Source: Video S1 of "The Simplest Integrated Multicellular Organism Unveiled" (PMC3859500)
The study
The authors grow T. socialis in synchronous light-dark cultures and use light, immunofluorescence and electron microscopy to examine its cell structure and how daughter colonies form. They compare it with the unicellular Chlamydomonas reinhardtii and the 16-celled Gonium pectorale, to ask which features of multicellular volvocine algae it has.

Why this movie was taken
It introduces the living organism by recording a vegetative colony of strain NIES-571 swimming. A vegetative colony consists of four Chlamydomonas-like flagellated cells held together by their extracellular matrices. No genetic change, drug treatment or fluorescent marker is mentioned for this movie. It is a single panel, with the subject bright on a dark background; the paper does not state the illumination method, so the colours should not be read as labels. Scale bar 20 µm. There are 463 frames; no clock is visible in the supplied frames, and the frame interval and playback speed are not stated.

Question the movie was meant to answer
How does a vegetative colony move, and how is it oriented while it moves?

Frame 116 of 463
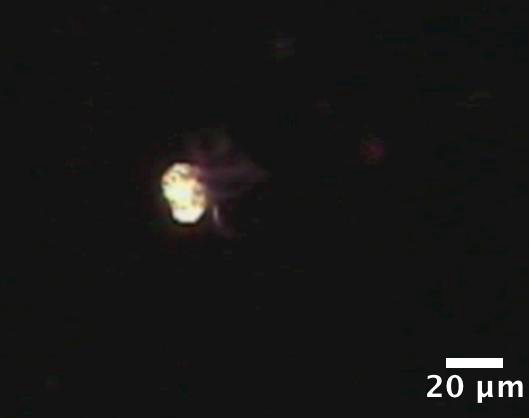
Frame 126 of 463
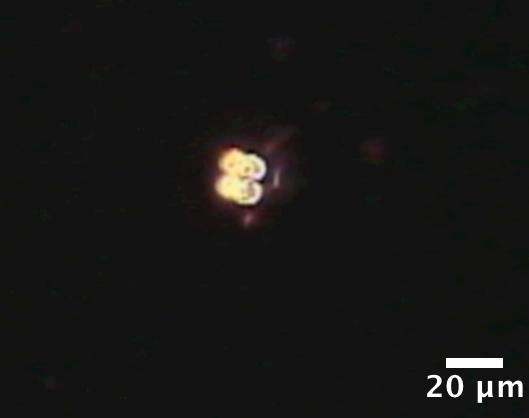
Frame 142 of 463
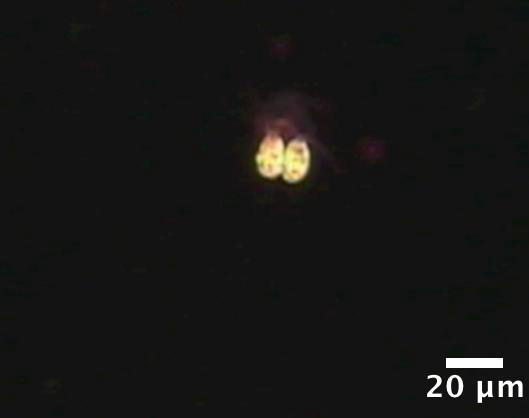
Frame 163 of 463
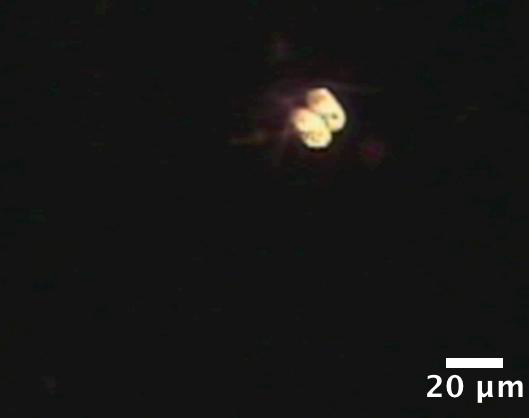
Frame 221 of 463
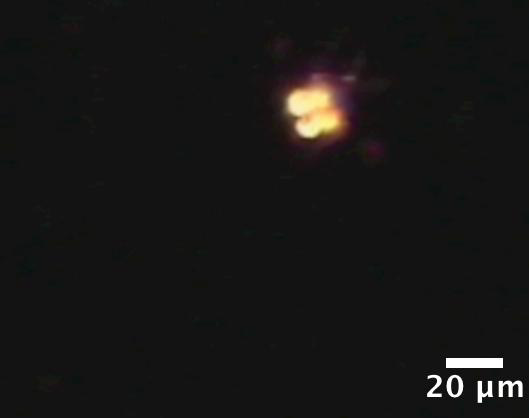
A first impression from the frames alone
Advance per frame differs about threefold between side views, so hidden depth travel is a poor explanation. Seen: with the colony in side view, visible travel is roughly 1 µm per frame in the non-rolling curve, about 2 in the short straight run (116-126) and about 3 in the final run. The notes often explained slow travel by motion in depth, but that cannot easily hide two thirds of it when the axis lies near the image plane. A stroke-like rhythm of about three frames is visible in the slow curve, and jolts over the movie recur about every 3.4 frames. Inference: if beat rate is similar, the distance gained per stroke changes. The cells may partly cancel one another by beating out of phase, one cell's flagella may weaken, or wall drag may be higher.

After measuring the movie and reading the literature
Four-celled alga slows threefold while turning sideways
One four-celled swimming alga, seen from the side, moves about three times more slowly in one stretch than in its final straight run, mainly because it is turning and sliding sideways rather than advancing along its axis, and the cause of that lost thrust cannot be told from this film.

What cannot be tested comes first: individual flagella, depth, distance from the glass and frame rate are all unavailable, so the cause of the slow travel stays open. This is one colony in one movie.

Tetrabaena pulls itself along with eight flagella at the front of a four-cell plate. The first reader saw that, in side view, it gains about one micrometre per frame in one stretch, two in another and three in the last. Tracking confirms it: 1.0, 1.8 and 3.2. Along the colony's own axis the contrast is larger, 0.7 against 3.1.

Travel in depth along the axis is a poor excuse, as the reader said: projected thickness puts the axis within about 20-35° of the image plane. One thing was missed. In the slow stretch the colony does not go where it points. It turns 108° in 30 frames and slides sideways about as fast as it advances. All four turning side-view runs, two in each direction, are slower than the single straight run. Turning does not set speed by itself, however: at similar turn rates headway ranges from 0.20 to 1.17 µm per frame. In one episode, around frames 14-54, the colony swings round a nearly fixed point 10 µm ahead of its centre, near the flagellar bases.

The flagella do not stop in the slow stretch. Their flicker runs at 0.30 cycles per frame there and 0.36 in the fast run, too small a fall to explain a fourfold loss of headway. That comparison rests on one clean pair. Two other runs give different peaks, 0.43 and 0.24, and two give none. The rates may be aliased, although 8.6 µm per apparent beat in the fast run matches published speed and beat frequency for this strain. The three-frame rhythm in the slow trajectory alone is not significant.

My best guess is that the pulls fail to add up along the axis. Weaker strokes are possible, since flicker is lower when slow; that link is largely shared with a steady speeding-up through the film. Contact with the glass could explain both the fixed pivot and that trend, and is known to slow and turn another alga. No left-right flagellar difference predicted turn direction.

The source paper says only that the colony swims bases forward while rotating. The principle is known in Chlamydomonas and Gonium. What remains new is a small description in Tetrabaena.

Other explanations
1. Wall drag or flagellar contact with glass (0.2 as main cause). For: the single fixed-pivot episode at 14-54; steady speeding-up through the film would fit leaving a surface; contact-triggered slowing and turning is published (PMC9586295). Against: in 133-163 the pivot advances about 0.6 µm/frame and the flagella keep moving. Depth unknown; not excluded.

2. Weaker or partly stopped flagella (0.15 as main cause). For: flicker amplitude 6.1-6.4 in two slow runs, 8.4 in the fast run; this strain shows spontaneous stops (PMC8547699). Against: the run at 127-150 has low flicker (6.37) yet moves 1.04 µm/frame, and the correlation is confounded with time.

3. Hidden depth travel (0.07). Tilt about 19-36° (cosine 0.81-0.95) in the slow stretch, about 20° in the fast. This excludes foreshortened axial travel, but not sideways drift in depth, because the slow motion is off-axis.

4. Lower beat frequency (0.05 as sole cause). A fall of about 17% is seen in the one clean pair, too small unless aliased.

5. Changed frame interval (0.03). No duplicates, only a 17% rhythm shift in the clean pair; the faint debris was too dim to serve as a clock.

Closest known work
Nearest in mechanism: PMC9683786 (passages opened): Chlamydomonas runs straight when its two cilia are synchronous, and turns and slows when synchrony is lost. Same speed-turn link; single cell, with cilia resolved.

Nearest colony: PMC7616084 (passages opened): 16-celled Gonium; unequal flagellar force gives curved helices and less net progress, and speed halves for some seconds when light direction changes. Differs in species and in showing helices.

Same strain: PMC8547699 (passages opened) and its correction PMC13456279 (opened): 137±27 µm/s, 16±3 Hz (8.6 µm per beat; the fast run here gives 8.6 per apparent beat), slower than predicted from four cells, spontaneous stops and backward swimming. The passages I read contain no within-track speed or pivot analysis; its movies were not seen.

PMC7616083 (passages opened): uncorrelated off-centre flagella in choanoflagellate colonies give torque and helical paths.

PMC9586295 (passages opened): flagellar wall contact triggers slowing and sharp turns in Heterosigma.

Left as new: only a description, in one Tetrabaena colony, of slow turning stretches and one near-stationary pivot.

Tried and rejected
Hidden axial depth travel: rejected from projected thickness.
Playback change: unlikely, no duplicates, small rhythm shift in the clean pair.
Debris as a clock: failed, too faint.
Left-right flagellar asymmetry as cause of turn direction: not supported, p=0.40.
Turn rate as sole predictor of speed: p=0.19.
Stroke rhythm in the slow trajectory alone: not significant.
Constant beat rate across all side views: dropped; 0.433 and 0.240 in two runs, no peak in two.
Repeated fixed pivots: dropped; one episode only.
Weaker flagellar flicker as an independent cause: left open, mostly confounded with time (0.76 falls to 0.37).

